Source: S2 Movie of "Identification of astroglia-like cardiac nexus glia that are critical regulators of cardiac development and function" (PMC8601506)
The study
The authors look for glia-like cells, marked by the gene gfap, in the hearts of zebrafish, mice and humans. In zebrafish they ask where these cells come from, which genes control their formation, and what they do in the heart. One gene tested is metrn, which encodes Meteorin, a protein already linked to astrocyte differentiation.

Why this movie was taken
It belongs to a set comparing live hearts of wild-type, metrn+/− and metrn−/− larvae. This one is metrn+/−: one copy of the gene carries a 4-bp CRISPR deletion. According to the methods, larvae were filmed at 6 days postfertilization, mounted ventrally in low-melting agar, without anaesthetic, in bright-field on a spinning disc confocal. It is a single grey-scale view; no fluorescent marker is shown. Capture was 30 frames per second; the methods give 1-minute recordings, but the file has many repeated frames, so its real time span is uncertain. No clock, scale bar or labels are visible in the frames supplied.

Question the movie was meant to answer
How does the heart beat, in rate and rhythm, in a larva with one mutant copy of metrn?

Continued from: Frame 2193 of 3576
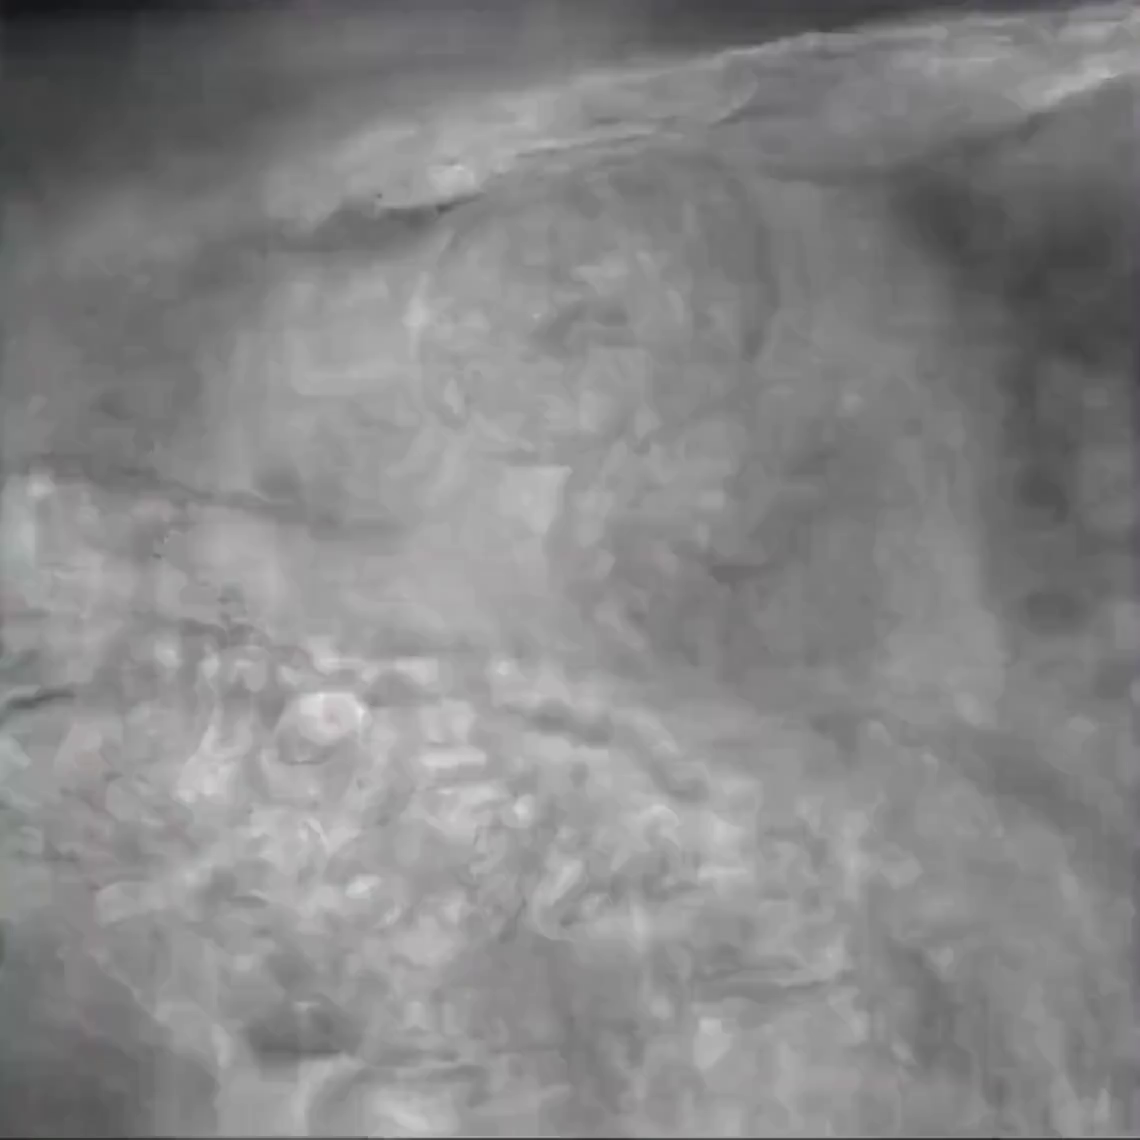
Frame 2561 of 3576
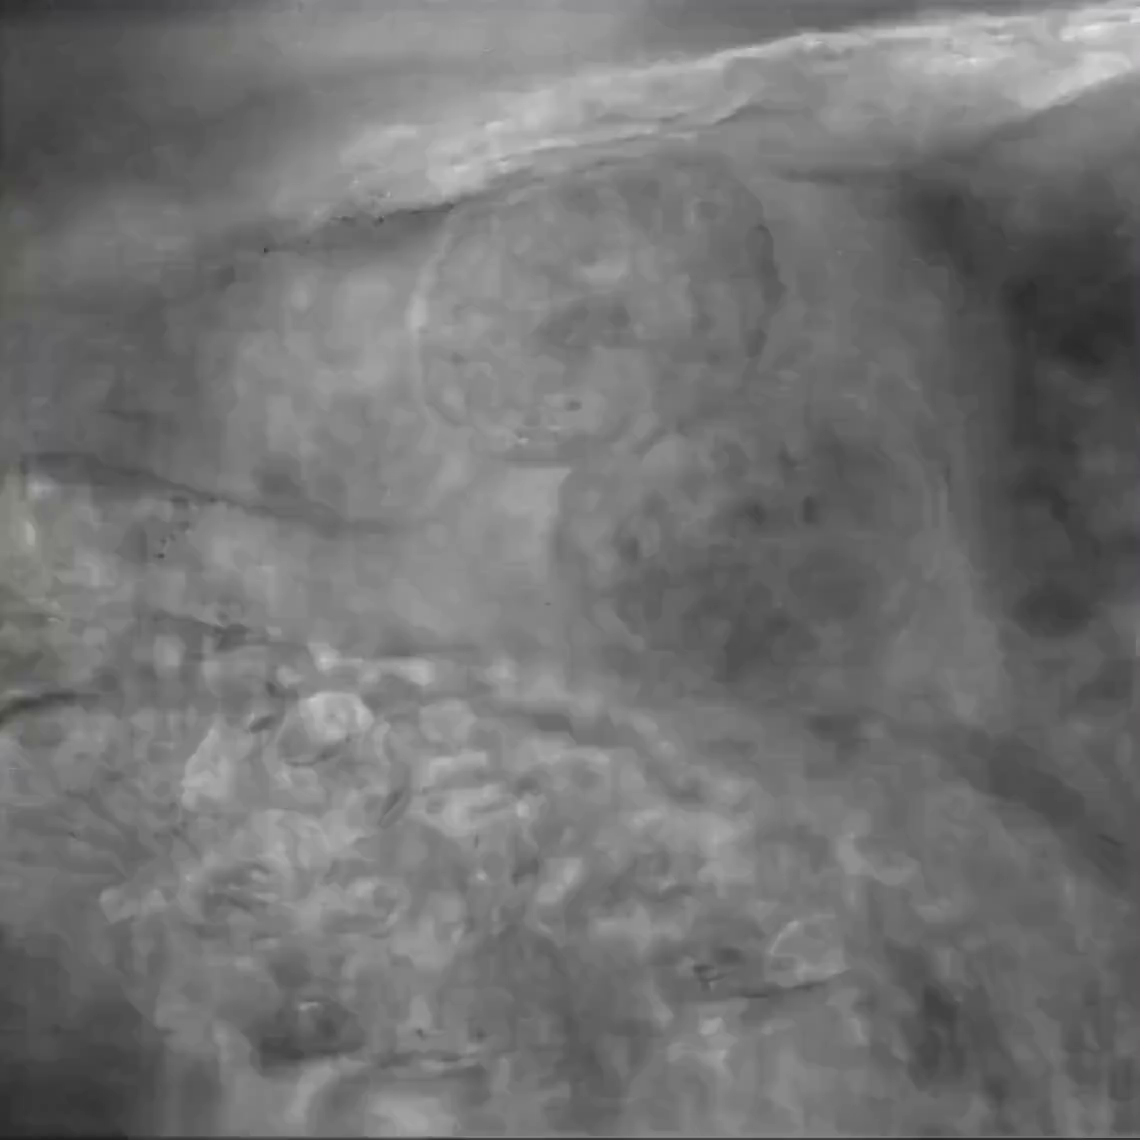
The ventricle is again near the end of ejection, with its muscle drawn into a compact, rounded mass around a slit of remaining lumen. The atrium beside it is broad and refilled. Dark specks inside it are probably blood cells, so venous return is filling it while the ventricle is contracted. The whole view darkens in this frame, so the atrium's deeper darkness does not show that it is fuller than before.

About 19 beats passed. The ventricle was compact beside a broad, dark atrium near 2251. It was wide at 2317, with rounded trabeculae along its far wall, and at 2377 beside a shrunken, pale-edged atrium. Near 2437 and 2497 the atrium was regaining blood while the ventricle was still wide, and the ventricle was compact six frames later each time (2443, 2503), which is early ejection.

The slow-looking cycle blends several beats, since these views lie about three beats apart. One metrn copy still supports alternating, similarly sized strokes at nearly the same spacing, with no long hold in either state.

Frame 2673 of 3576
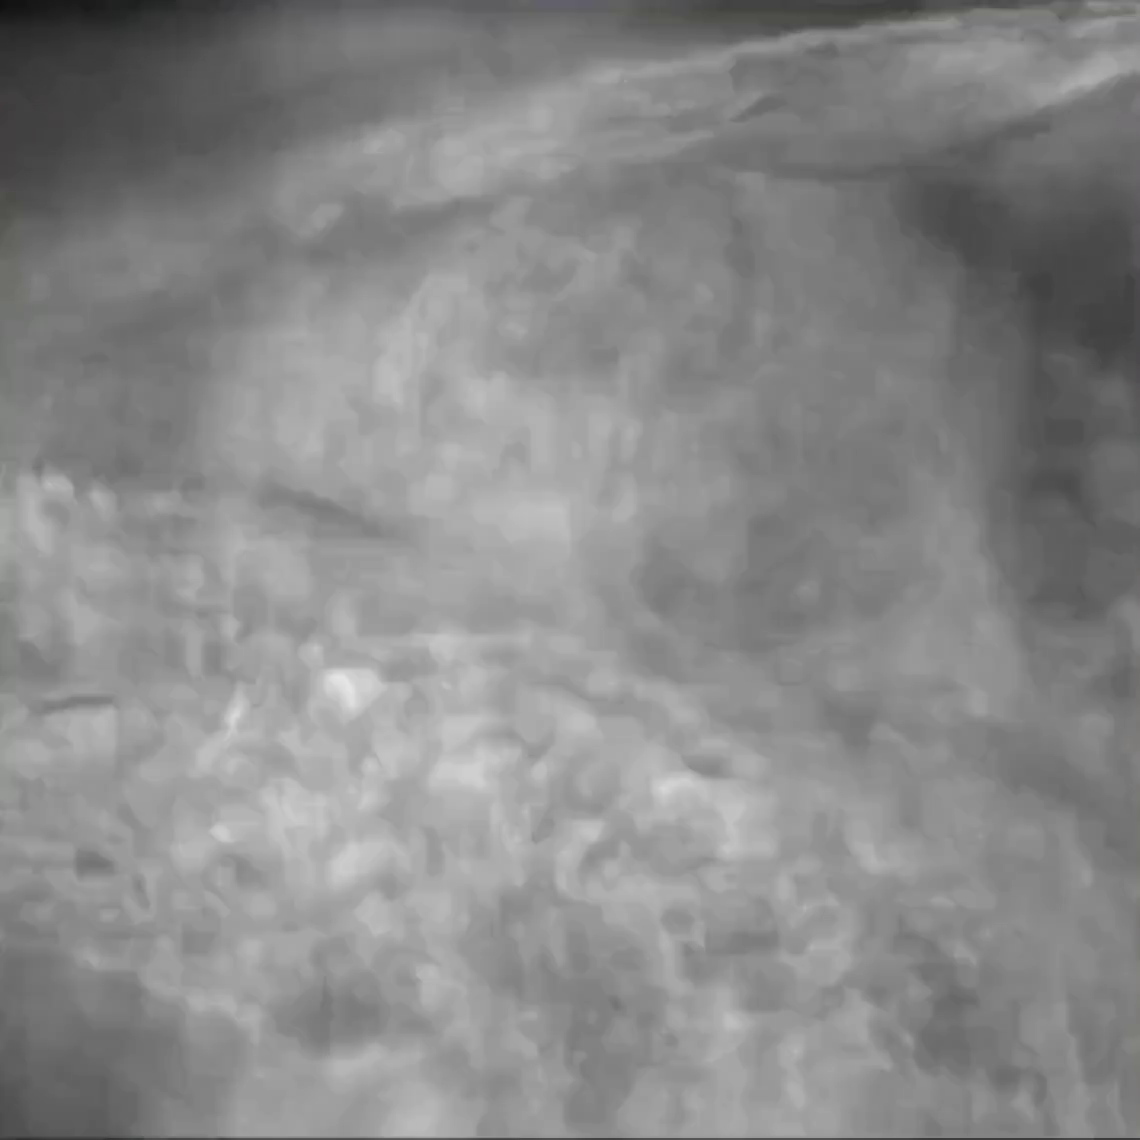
The ventricle is contracted beside a broad, refilled atrium, while the neighbouring viscera have shifted and lost sharp detail. A body twitch, jaw movement or gut contraction is plausible in this unanaesthetized larva, though a focus change could add to the blur. Shifts of similar size recur through this stretch, beside full as well as compact ventricles, so this one is not clearly a separate event or a tug from ejection.

Between five and six beats passed. The ventricle was full at 2569, 2587, 2611, 2629 and 2647, with trabeculae along its far wall and a faint or shrunken atrium, and compact beside a dark atrium at 2581, 2599, 2623 and 2641. At 2653 it had begun to narrow as the atrium refilled, and by 2659 it was compact.

The ventricle has looked small in every view since 2659. One image is repeated there, so a relaxation may have been hidden by the capture, but a brief pause would look the same.

Both chambers otherwise alternate at the usual spacing with one metrn copy.

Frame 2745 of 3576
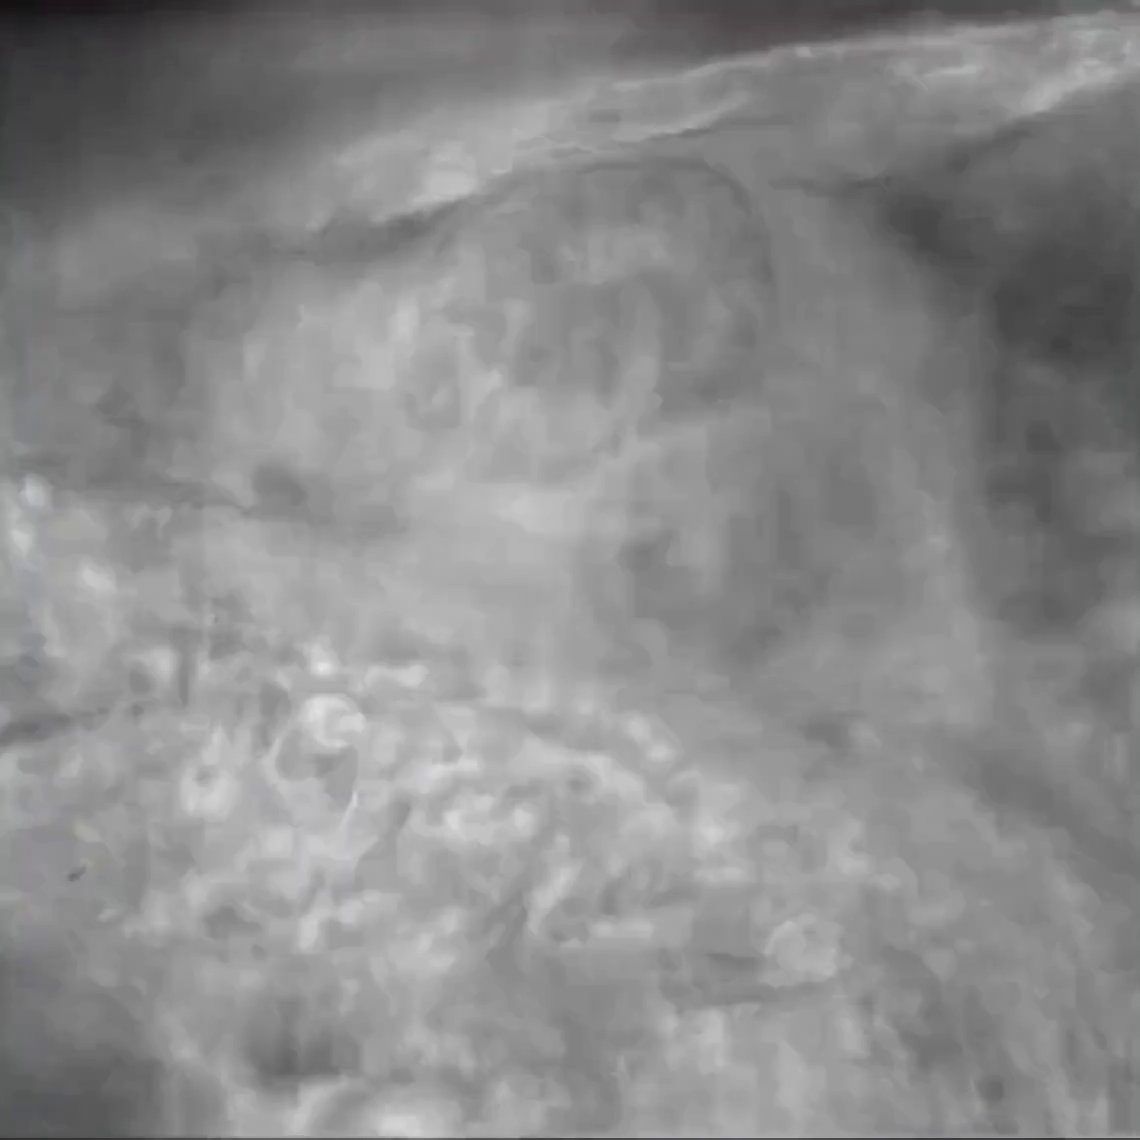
The ventricle is starting to reopen, its muscle still folded around a small lumen beside a broad atrium. It had been compact a few frames earlier (2737).

Nearly four beats passed. The ventricle was full at 2689, 2707 and 2725, with trabeculae along its far wall and the atrium collapsed to a pale-edged sac at 2707. It was compact beside a refilled atrium at 2695 to 2701, 2713 to 2719 and 2737. At 2731 it was narrowing again while the atrium darkened, which is ejection between the full view at 2725 and the compact one at 2737. One beat takes about 19 file frames, so the 24 frames from 2721 to now hold a little more than one whole cycle.

The viscera shifted several times, beside every full ventricle seen here as well as beside some compact ones. Ejection alone therefore does not explain the movement. Gut, jaw or body movement could contribute.

Atrioventricular coordination continues with one metrn copy, with each filling followed by an ejection.

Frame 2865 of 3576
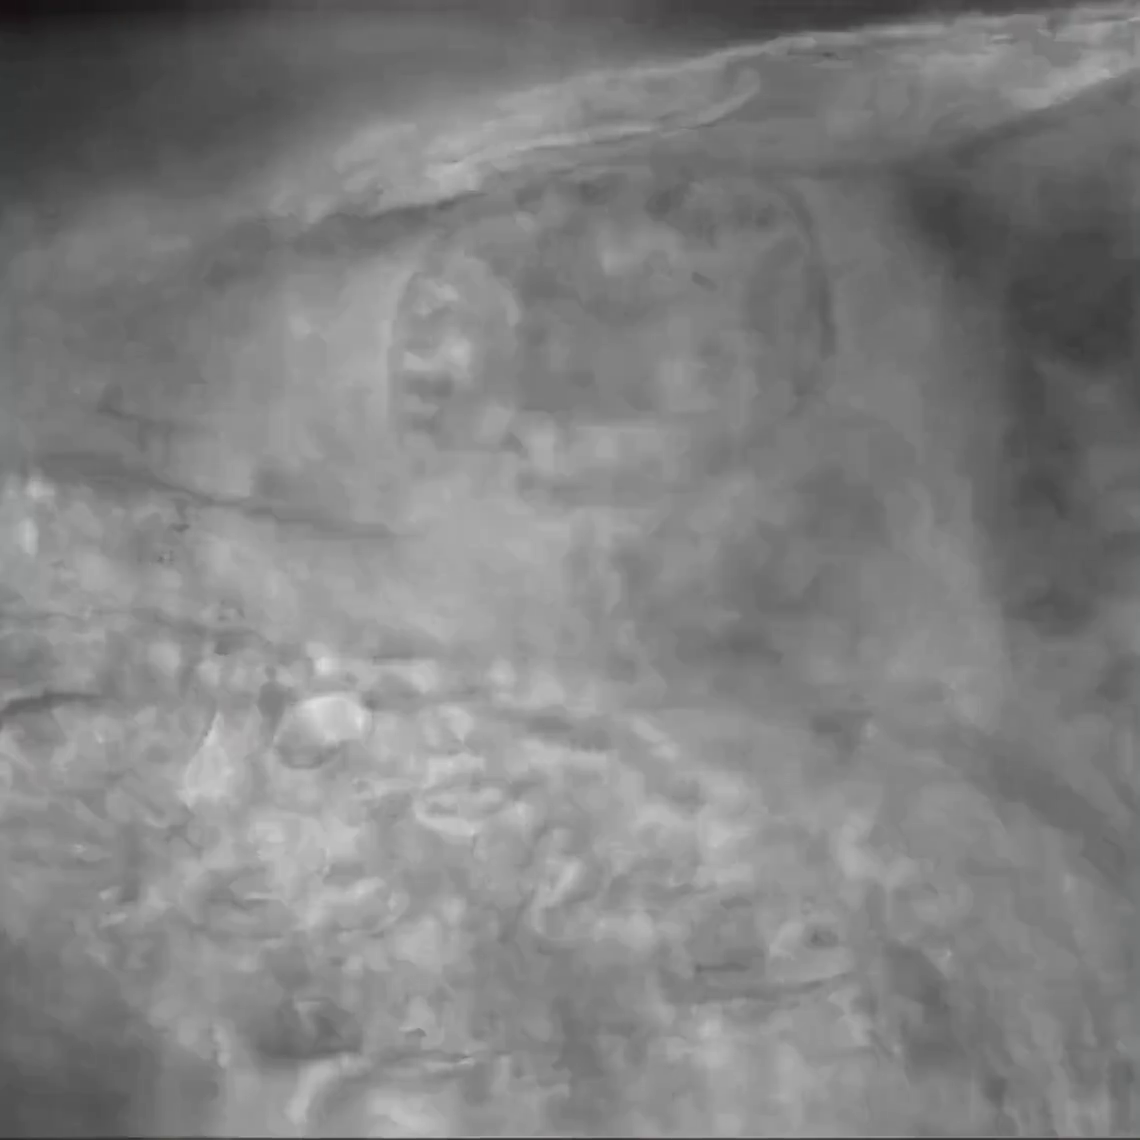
The ventricle is beginning to eject while the atrium regains blood, after about six complete beats in this stretch. The ventricle reopened around a smooth lumen by 2761 and was full at 2785, with a pale ridge, probably atrioventricular canal or valve tissue, beside the faint atrium. At 2803 the atrium was a shrunken, pale-edged sac. It was dark with blood again by 2827 and had emptied once more by 2839 to 2845, as the ventricle reached full width.

The ventricle contracted between those two atrial emptyings: it was compact at 2809 to 2815, full again at 2821, and compact at 2833. Every atrial emptying in this stretch was followed by a ventricular ejection, so there is no sign of atrioventricular block.

The viscera were shifted in most views of a compact ventricle here and in none of a full one. This fits a tug from ejection, but the link has not held in other stretches, so its cause is open.

With one metrn copy, conduction looks one-to-one here, and the spacing stays near 19 file frames a beat.

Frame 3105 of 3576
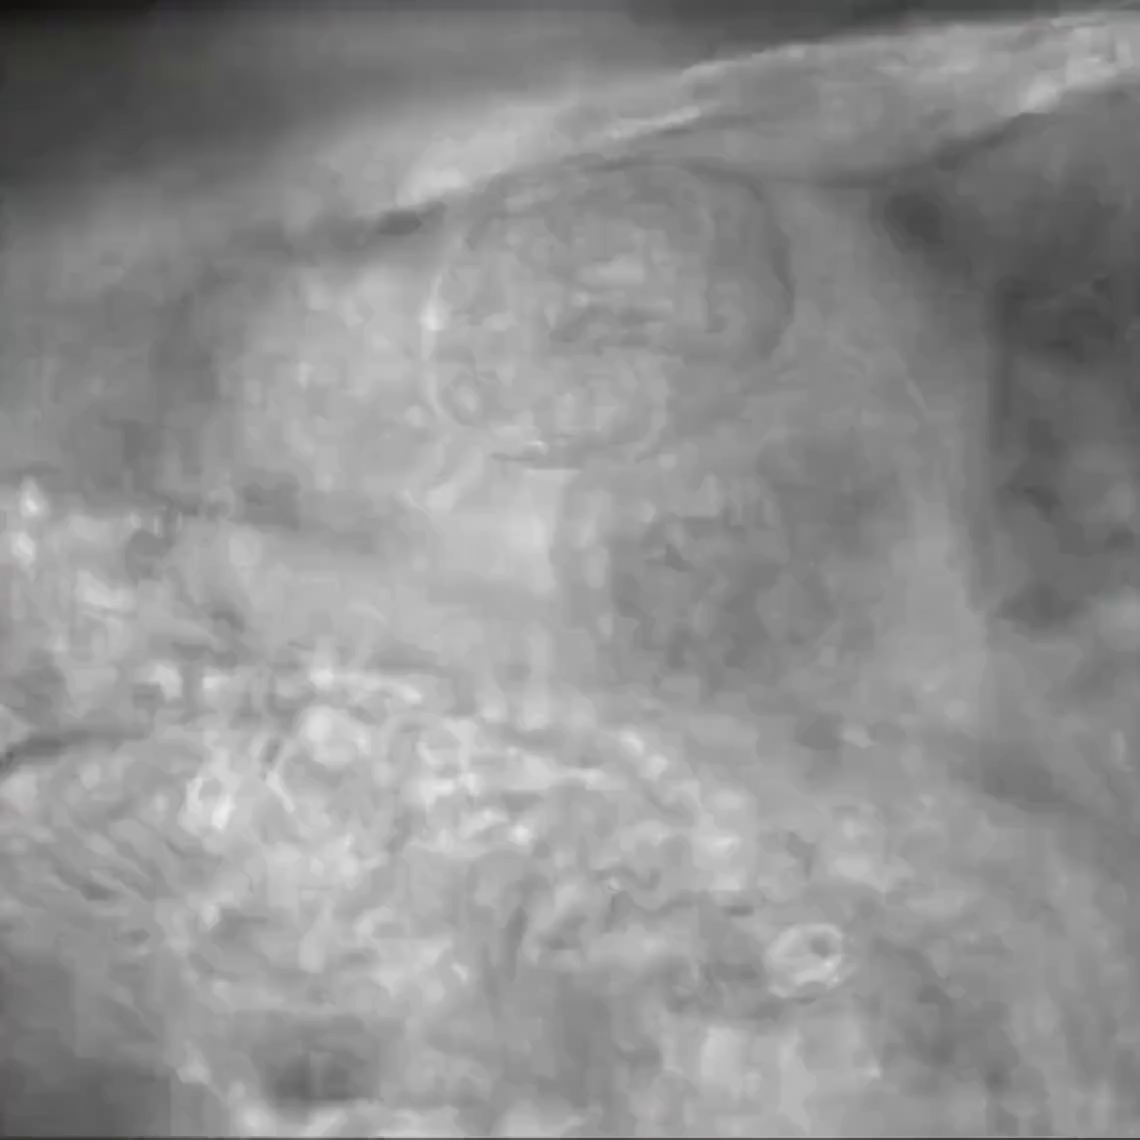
The ventricle has emptied about twelve times in this stretch, and it is now near the end of systole. Its trabeculae crowd around a narrow slit of lumen, while the atrium is dark and granular, probably packed with returning blood cells.

The atrium emptied repeatedly. It was a shrunken, pale-edged sac beside a full ventricle at 2917, 2959, 3013 and 3073, with the ventricle compact in between (2929, 2947 to 2953, 2971, 3025, 3067). At 2905 and 2983 the ventricle was narrowing as the atrium refilled, each time soon after a full view (2899, 2977), so both are ejection. The apparently slow squeeze from 2985 to 3105 blends about six beats.

The viscera shifted in half of the views with a compact ventricle and in a quarter of those with a full one. They were shifted at 2947 and now but not at 2953 or 3025, when the ventricle was just as small. Ejection may contribute a tug, but it does not set the movement alone.

With one metrn copy, strokes remain similar in size, and filling and ejection alternate at the usual spacing.

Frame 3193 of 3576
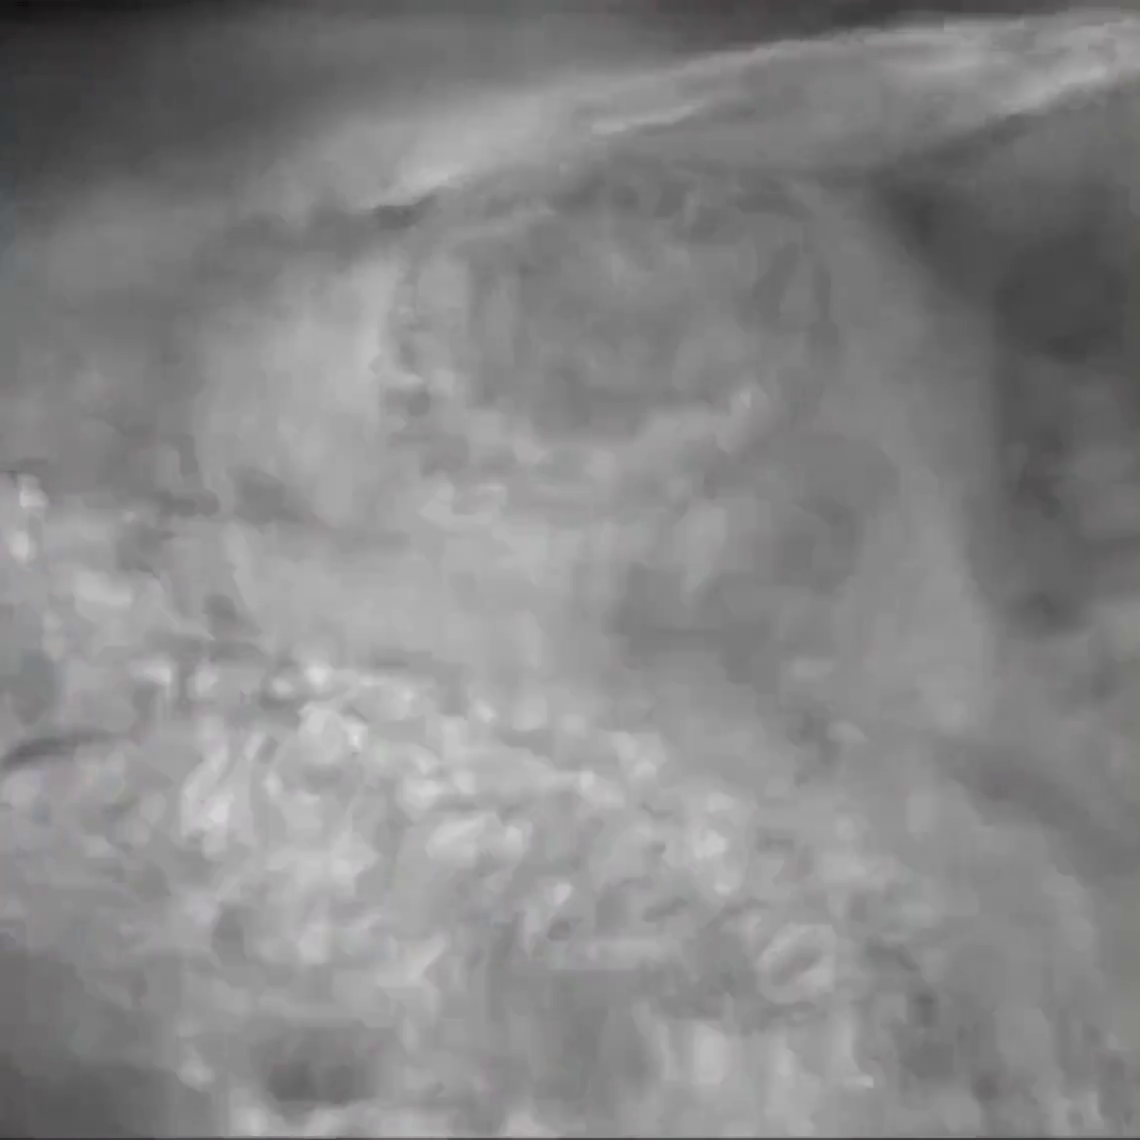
The ventricle has emptied and refilled several times, and it is now late in filling, with the atrium contracting into it. Nearly five beats passed. The ventricle was full beside a faint or collapsed atrium at 3115, 3133, 3151 and 3169, and compact beside a dark atrium at 3121 to 3127, 3145, 3163 and 3187.

The steps within a beat show in sequence. At 3151 the ventricle was wide, after the compact view at 3145. At 3157 trabeculae ringed a narrowing lumen while the atrium darkened, and at 3163 the muscle was indistinct and contracted. At 3181 the ventricle was narrowing after its full state at 3169 to 3175, not reopening. It was compact at 3187 and has now widened around a smooth-rimmed lumen as the atrium shrinks, with a pale ridge, probably canal or valve tissue, at the junction.

The viscera held their usual position at 3163, with the ventricle contracted, but are shifted now beside an open ventricle. Ejection therefore does not explain their movement, and gut or body movement may contribute.

Coordinated filling persists with one metrn copy at nearly the same spacing.

